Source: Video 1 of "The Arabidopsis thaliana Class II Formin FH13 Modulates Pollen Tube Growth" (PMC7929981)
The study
Formins are proteins that nucleate actin filaments. The authors study FH13, a Class II formin of Arabidopsis thaliana expressed in pollen among other tissues, using insertion mutants and plants carrying fluorescently tagged FH13. They germinate pollen on agarose medium and examine the pollen grains and tubes.

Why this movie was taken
It is part of the description of where tagged FH13 is found inside living pollen tubes. The tube comes from a wild-type background plant carrying FH13-Venus (a yellow fluorescent protein tag) driven by FH13's own promoter; companion movies show the same construct in an fh13-1 mutant and an overexpressed FH13-YFP. Green is the FH13-Venus fluorescence, overlaid on the grey bright-field image. One panel, spinning disc confocal microscopy; 11 frames, with the printed clock running from 0 to 93 s (about 9 s apart if evenly spaced). Scale bar 10 µm. The frames carry no genotype label; the genotype is taken from the caption matching the file number.

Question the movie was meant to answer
Where in the pollen tube is the FH13-Venus signal, and does its distribution change over time?

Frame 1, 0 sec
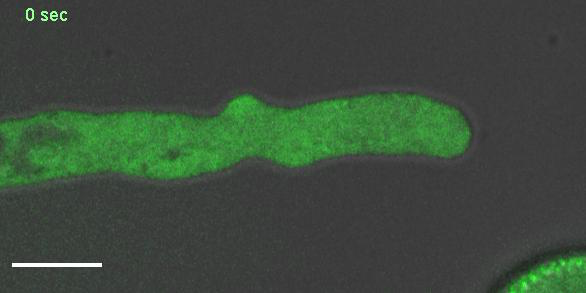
A pollen tube is a single cell that extends only at its tip, where vesicles deliver membrane and wall material while turgor pushes the wall outward. In pollen tubes generally, actin cables in the shank carry organelles and vesicles along the flanks toward the tip and back through the centre, and a finer, fast-turning actin array near the apex helps focus secretion. Formins start and elongate these filaments. Class I formins often sit in membranes, but Class II formins such as FH13 have no transmembrane segment, so FH13 could be free in the cytosol or recruited to vesicles, membrane or actin. FH13-Venus, driven by its own promoter, should tell these apart.

At the start, FH13-Venus fills the cytoplasm right up to the rounded apex, with no evident cap at the tip, cortical line or actin-like cables, which suggests a largely soluble pool. Farther back, the protein is excluded from an irregular, curved compartment and a few smaller spots, probably vacuoles or other organelles. The side bulge and uneven width suggest that growth was irregular earlier; whether the tip is extending now cannot be told from one frame. The bright dots at the rim of the neighbouring pollen grain may be wall autofluorescence rather than FH13.

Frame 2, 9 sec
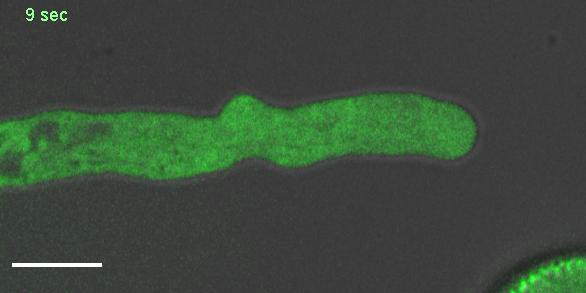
The tube is growing: its apex has advanced by roughly 0.6 µm in 9 s while the older side bulge stayed essentially in place, so new surface was added at the tip rather than by stretching of the shank. That is about 4 µm per minute, though a single interval gives only a rough rate. FH13-Venus fills the newly formed apical space as evenly as before, with no cap or cortical line, so extension at this rate does not require visible enrichment of FH13 at the tip. A small active fraction bound to actin or membrane could still be hidden in the soluble pool.

Farther back, the curved compartment that excludes FH13 now appears as several separate dark profiles, with labelled cytoplasm between them. A pliable vacuole dragged by actin-myosin streaming could do this within seconds, but a tubular vacuole shifting through the thin optical section would also look broken up.

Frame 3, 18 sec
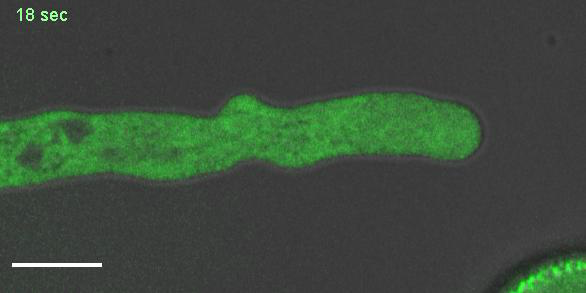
The tube keeps extending while its rear cytoplasm rearranges. The apex gains another 0.4 to 0.5 µm in 9 s, with the bulge again fixed, so two successive intervals now support tip growth at about 3 to 4 µm per minute. FH13-Venus fills this new space without forming a cap or cortical line, as expected of a protein that diffuses much faster than the tip advances.

In the rear shank, two large compartments that exclude FH13 now lie farther forward. If they are the two rearmost profiles from the last frame, they moved about 2 to 3 µm tipward, roughly 0.25 to 0.35 µm/s, several times faster than the tip, and they kept nearly the same 5.7 to 5.8 µm between their centres. A kept spacing suggests that the two are linked or carried in one stream, as vacuoles or other bodies moved by actin-myosin streaming could be, although their changed outlines leave reshaping or movement through the focal plane possible. FH13-Venus shows no bright rim around them, so there is no visible sign of enrichment on their membranes. The large compartments remain well behind the apex.

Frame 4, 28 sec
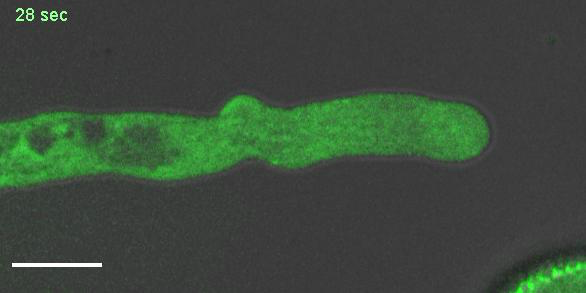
The tube is still growing at its tip while large compartments continue to move through the shank. The apex gains about 0.9 to 1 µm in 10 s, between 5 and 6 µm per minute, with the side bulge still fixed; one interval is too short to call this acceleration.

The two dark compartments, each 2.5 to 3 µm across, both shift roughly 2 µm and still lie just under 6 µm apart, so they behave as a linked pair. Ahead of them, a broad zone at least 6 µm long has lost much, but not all, of its FH13-Venus signal, leaving labelled cytoplasm along the flanks. A large partly excluding body followed by two small, strongly excluding ones is what a male germ unit would look like: the vegetative nucleus leads the two connected sperm cells, about 42 µm behind the tip in other Arabidopsis tubes (PMC11211427), and this zone lies about 38 µm behind. Sperm cells are closed off by their own membranes, so cytosolic FH13 of the tube cell could not enter them. Without a DNA or tonoplast marker, vacuoles and an organelle cluster remain possible.

FH13-Venus is nearly 20% stronger in the apical dome than just behind it, though no stronger than in the older shank. Fewer excluding organelles in the dome could explain this contrast, and there is still no distinct cortical line.

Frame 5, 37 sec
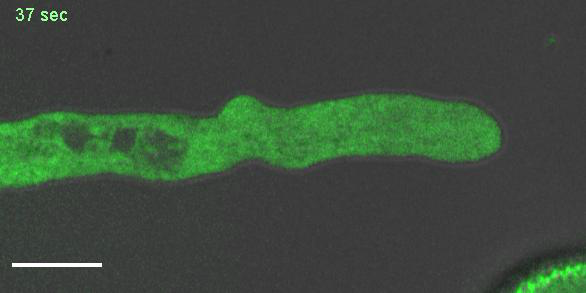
The tube is extending faster, and the bodies in its shank are moving faster too. The apex gains about 1.4 µm in 9 s, near 9 µm per minute and at least double the early rate, while the side bulge stays fixed. With the previous rise, this now looks like real acceleration. The dome is also more tapered, suggesting that wall yielding or secretion has focused on a narrower zone. Pollen tubes often grow in pulses, but one rise does not show oscillation.

The two rear compartments advance about 3.5 to 3.9 µm each, near 0.4 µm/s, with the small bright patch between them keeping pace. Coherent transport, by streaming or along a shared track, fits this better than drifting focus. The broad FH13-poor zone ahead moves only about 2 µm and becomes mottled, so the pair is closing on it; a lobed vegetative nucleus and an organelle cluster would both give labelled gaps inside.

FH13-Venus remains roughly 15% stronger at the apex than in the region just behind, and is brightest at the extreme tip, as growth speeds up. This could mean a modest recruitment of FH13 or of FH13-bearing vesicles, but the difference is not much larger than the uneven texture elsewhere in the tube and the older shank is about as bright, so cytoplasm freer of organelles would explain it too.

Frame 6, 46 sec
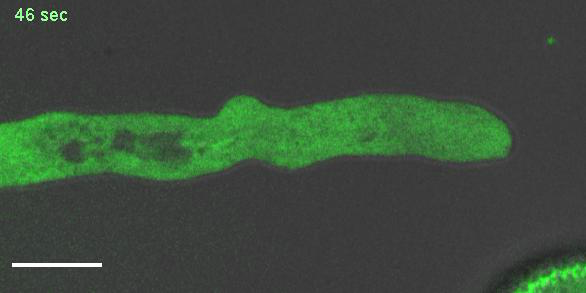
The tube keeps its faster growth, and its apex is now extending unevenly. The tip gains about 1.1 to 1.2 µm in 9 s, near 7 to 8 µm per minute, so the higher rate has lasted a second interval. One flank of the dome slopes back while the most advanced point has shifted toward the other, suggesting that secretion or wall yielding has moved off-axis, perhaps starting a turn.

FH13-Venus is now about 25% stronger at the tip than in the region behind it, the clearest apical contrast so far and the third frame in a row to show it, although the apex is narrower. The older shank is about as bright, so part of the contrast is a dim subapical region rather than a bright tip. The two flanks of the apex are equally bright, so the shift in direction has no visible FH13 counterpart.

Behind the bulge, net forward transport has paused. The front compartment barely moved and the rear one slid about 1.5 µm across the tube; their kept spacing of about 5.8 µm argues that they are the same linked pair rather than newcomers. The FH13-poor zone also stays nearly in place. Movement in the shank therefore looks intermittent and not coupled to tip speed, weakening the idea that both were accelerating together.

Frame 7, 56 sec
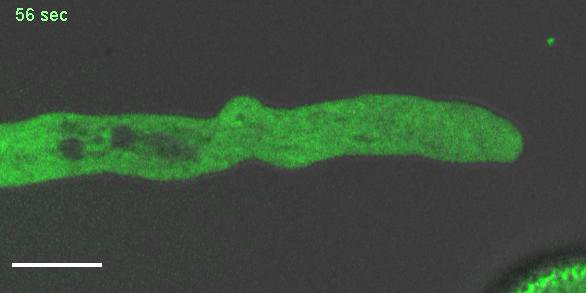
The tube keeps its fast growth along the new, off-axis direction. The apex gains about 1.3 µm in 10 s, near 8 µm per minute, for a third fast interval, so this is a sustained phase rather than a brief surge. One flank now slopes back over a longer distance while the leading point stays toward the other, which strengthens the case for a turn. Secretion or wall loosening is probably still biased to that side. FH13-Venus has lost the apical contrast of the last three frames and fills the new dome almost evenly, with no patch at the leading side and no cortical line. Growth stays fast without it, so any apical enrichment was short-lived and not needed to hold this rate.

In the rear shank, the two dark compartments hardly move, confirming that their forward transport has stalled while the tip advances. Labelled cytoplasm forms a bright ring around a small profile between them; this could be cytoplasm squeezed between organelles, or local FH13 enrichment, and one frame cannot decide. A small dark spot now shows in the side bulge, probably an organelle that moved in or came into focus.

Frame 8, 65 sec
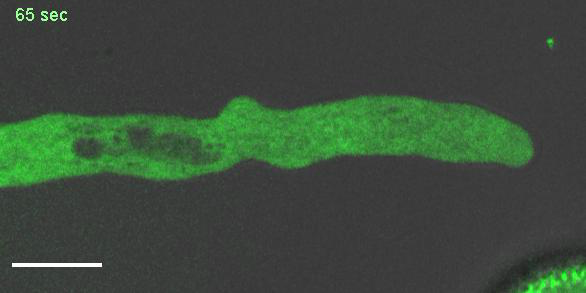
The tube keeps growing fast and is now turning, while forward transport in the shank restarts. The apex gains about 1.1 to 1.2 µm in 9 s, near 8 µm per minute. The dome now protrudes beyond the older line of the flank toward which its leading point had shifted, so new wall is being added off-axis and the bend is real. FH13-Venus fills this skewed dome evenly on both flanks, so steering has no visible FH13 counterpart, and fast growth again continues without apical contrast.

In the rear shank, both dark compartments, the small profile between them and the FH13-poor zone all move about 2 µm tipward, near 0.2 µm/s, largely keeping their order; the pair is still just under 6 µm apart. This looks like one linked unit, as expected of a male germ unit with its two sperm cells trailing the vegetative nucleus; the earlier stall was only a pause. In other Arabidopsis tubes the nucleus moves forward with pauses and backward steps, influenced by actin-myosin streaming and steadied by microtubules and kinesins (PMC11211427). Tip speed held through both the pause and the restart, so the two are not tightly coupled over these seconds.

The bright FH13-Venus ring around the small profile has largely faded, which favours transiently squeezed cytoplasm over stable recruitment to its membrane.

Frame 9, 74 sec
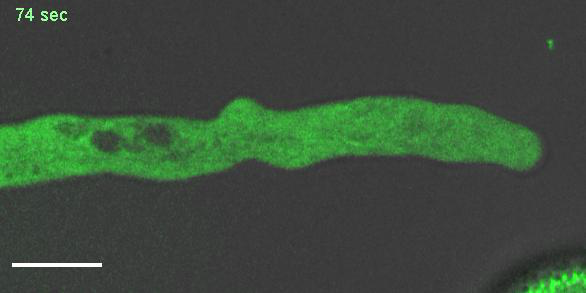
The tube keeps growing along its new bend, while the leading part of the moving group fades from view. The apex gains about 0.8 to 0.9 µm in 9 s, between 5 and 6 µm per minute, below the preceding three intervals; this may be the start of slowing, but one interval cannot show it. FH13-Venus still fills the curved dome evenly, with no cap or cortical line.

In the rear shank, the two dark compartments each move another 2 µm or so tipward, near 0.2 µm/s, with their spacing kept. The broad FH13-poor zone ahead of them has largely vanished, leaving faint traces beside and ahead of the front compartment, and cytoplasmic FH13-Venus now fills most of its place. It most likely left the thin optical section: the neighbouring pollen grain's outline in the section keeps shrinking, which shows that the focal plane is drifting, and no matching zone appears farther forward. The refilling therefore says that mobile cytosolic FH13 lies above or below the body, and it does not show that the group has come apart. Fainter FH13-poor profiles now show behind the pair, probably further organelles entering the section.

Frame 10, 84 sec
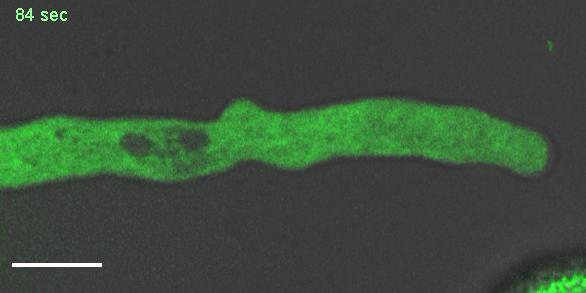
The tube is still growing along its bend, but more slowly, while the pair in its rear shank speeds up. The apex gains about 0.7 to 0.8 µm in 10 s, near 4 to 5 µm per minute. After the smaller drop before it, this points to real slowing toward the early rate. One rise and fall is compatible with pulsed growth but does not show a repeating oscillation. FH13-Venus still shows no cap or cortical line; the narrow apex is now about 15% dimmer than the shank some way behind it, but the drifting focal plane and the thinner apical cytoplasm could produce that without any FH13 moving away from the tip.

Behind the bulge, the two dark compartments advance about 3.3 and 3.9 µm, up to 0.4 µm/s, with the front one pulling slightly ahead and both becoming more elongated. A faint FH13-poor area lies beside the front one, perhaps the edge of the broad body that had led them. Flexible sperm cells or vacuoles stretched in a stream would fit, though a changing optical section could also alter their outlines. Their speeding up as the tip slows further argues against tight coupling. FH13-Venus refills the space they left and forms no persistent bright rim around them, again fitting a mobile cytosolic pool.

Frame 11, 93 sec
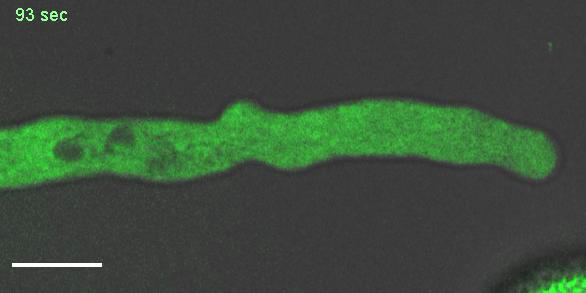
The tube is still extending along its bend, while the bodies behind the bulge abruptly lie farther back. The apex gains about 0.9 to 1 µm in 9 s, near 6 µm per minute, so the recent slowing has not continued.

In the rear shank, a pair of dark compartments now lies about 7.5 to 8 µm behind the previous pair's positions. It has the same size, the same spacing of about 6 µm and much the same tilt across the tube as before, again with a faint FH13-poor patch ahead of it, almost repeating the arrangement at 46 to 56 s. This makes a backward run of one linked group, at 0.8 to 0.9 µm/s, more likely than replacement by look-alike followers, though one 9 s gap cannot exclude that. Backward steps are known for the male germ unit in other Arabidopsis tubes (PMC11211427, PMC7921805), but sperm cells tracked there moved far more slowly (PMC7921805), so a streaming vacuole pair also stays possible.

FH13-Venus refills the vacated space without a stable rim. Over 93 s of growth, roughly 9 to 10 µm, FH13 stays largely cytosolic up to the apex, with no persistent enrichment; the apex was relatively bright at 28 to 46 s and is now about 15% dimmer than the shank, while focus drifts. A small filament- or membrane-bound fraction remains possible.

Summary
A pollen tube extends only at its apex, where secretion supplies membrane and wall while turgor drives expansion; other work shows that actin organises this delivery. Here the apex advanced nearly 10 µm in 93 s while the older side bulge stayed essentially fixed, confirming tip growth. Growth began near 3 to 4 µm per minute, peaked near 9 at 37 s, held near 8 until 65 s, then slowed to roughly 5 to 6 by 74 to 93 s. From 46 s the apex became lopsided, and by 65 to 74 s new wall had made a real bend. FH13-Venus filled each newly formed region through all of this. In the shank, two compartments about 2.5 to 3 µm wide excluded FH13-Venus and stayed 5 to 6 µm apart throughout, behind a larger, partly excluding body. They moved tipward at 0.2 to 0.4 µm/s, paused at 46 to 56 s, and at 93 s lay 7.5 to 8 µm farther back, most likely by reversal because the spacing and layout were kept. The order, sizes and distance from the tip fit a male germ unit, with the vegetative nucleus leading two sperm cells; without a marker, vacuoles remain possible. None was seen moving past the bulge into the distal tube.

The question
FH13-Venus is spread through the cytoplasm from the shank to the apex, and is reduced mainly where organelles or enclosed cells exclude it. No frame shows a sharp apical cap, cortical line or actin-like cables. The distribution does change modestly over time. From 28 to 46 s the apex was 15 to 25% brighter than the region just behind it, around the time growth sped up, but it was about as bright as the older shank and evened out by 56 s while growth stayed fast. By 84 to 93 s the apex was about 15% dimmer than the shank, as the optical section drifted and the tip narrowed, so this need not be redistribution. In the companion tube overexpressing FH13-YFP the apex is about 1.3 to 1.8 times brighter than the shank in every frame, so this imaging can show strong enrichment when it exists. The movie answers clearly for the bulk pool, and only partly overall: a soluble background, one optical section and 9 s sampling could hide small or brief bound pools.

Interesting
1. The newly formed tube is narrower, about 5 µm against 6 to 7 µm at the start, and tapering began as growth sped up. Secretion or wall yielding may have focused on a smaller zone. The older shank also lost 0.5 to 0.9 µm of apparent width as focus drifted, so only part of the later difference is real; the taper by 56 s came before most of that loss. Z-stacks with vesicle and pectin markers would test the cause.

2. FH13-Venus at the apex was relatively brightest at 28 to 46 s, around the growth peak, yet it showed no asymmetry as the tip turned. FH13 might help start a growth surge without steering it, or the brightness may only reflect organelle-free cytoplasm; confidence is low. Imaging FH13 at 1 to 2 s intervals with free Venus as a volume control, an actin marker and active ROP (a GTPase that sets the growth site), and comparing surges and turns in *fh13-1*, would help.

3. The linked pair behind the bulge may be the two sperm cells, seen as unlabelled shadows in FH13-Venus cytoplasm. In other Arabidopsis tubes the vegetative nucleus precedes the sperm cells about 42 µm behind the tip, and streaming affects its speed while microtubules and kinesins keep it in step with the tip (PMC11211427). The reversal at 93 s is faster than expected for sperm cells, so this is a guess to test with a histone marker and a tonoplast marker.

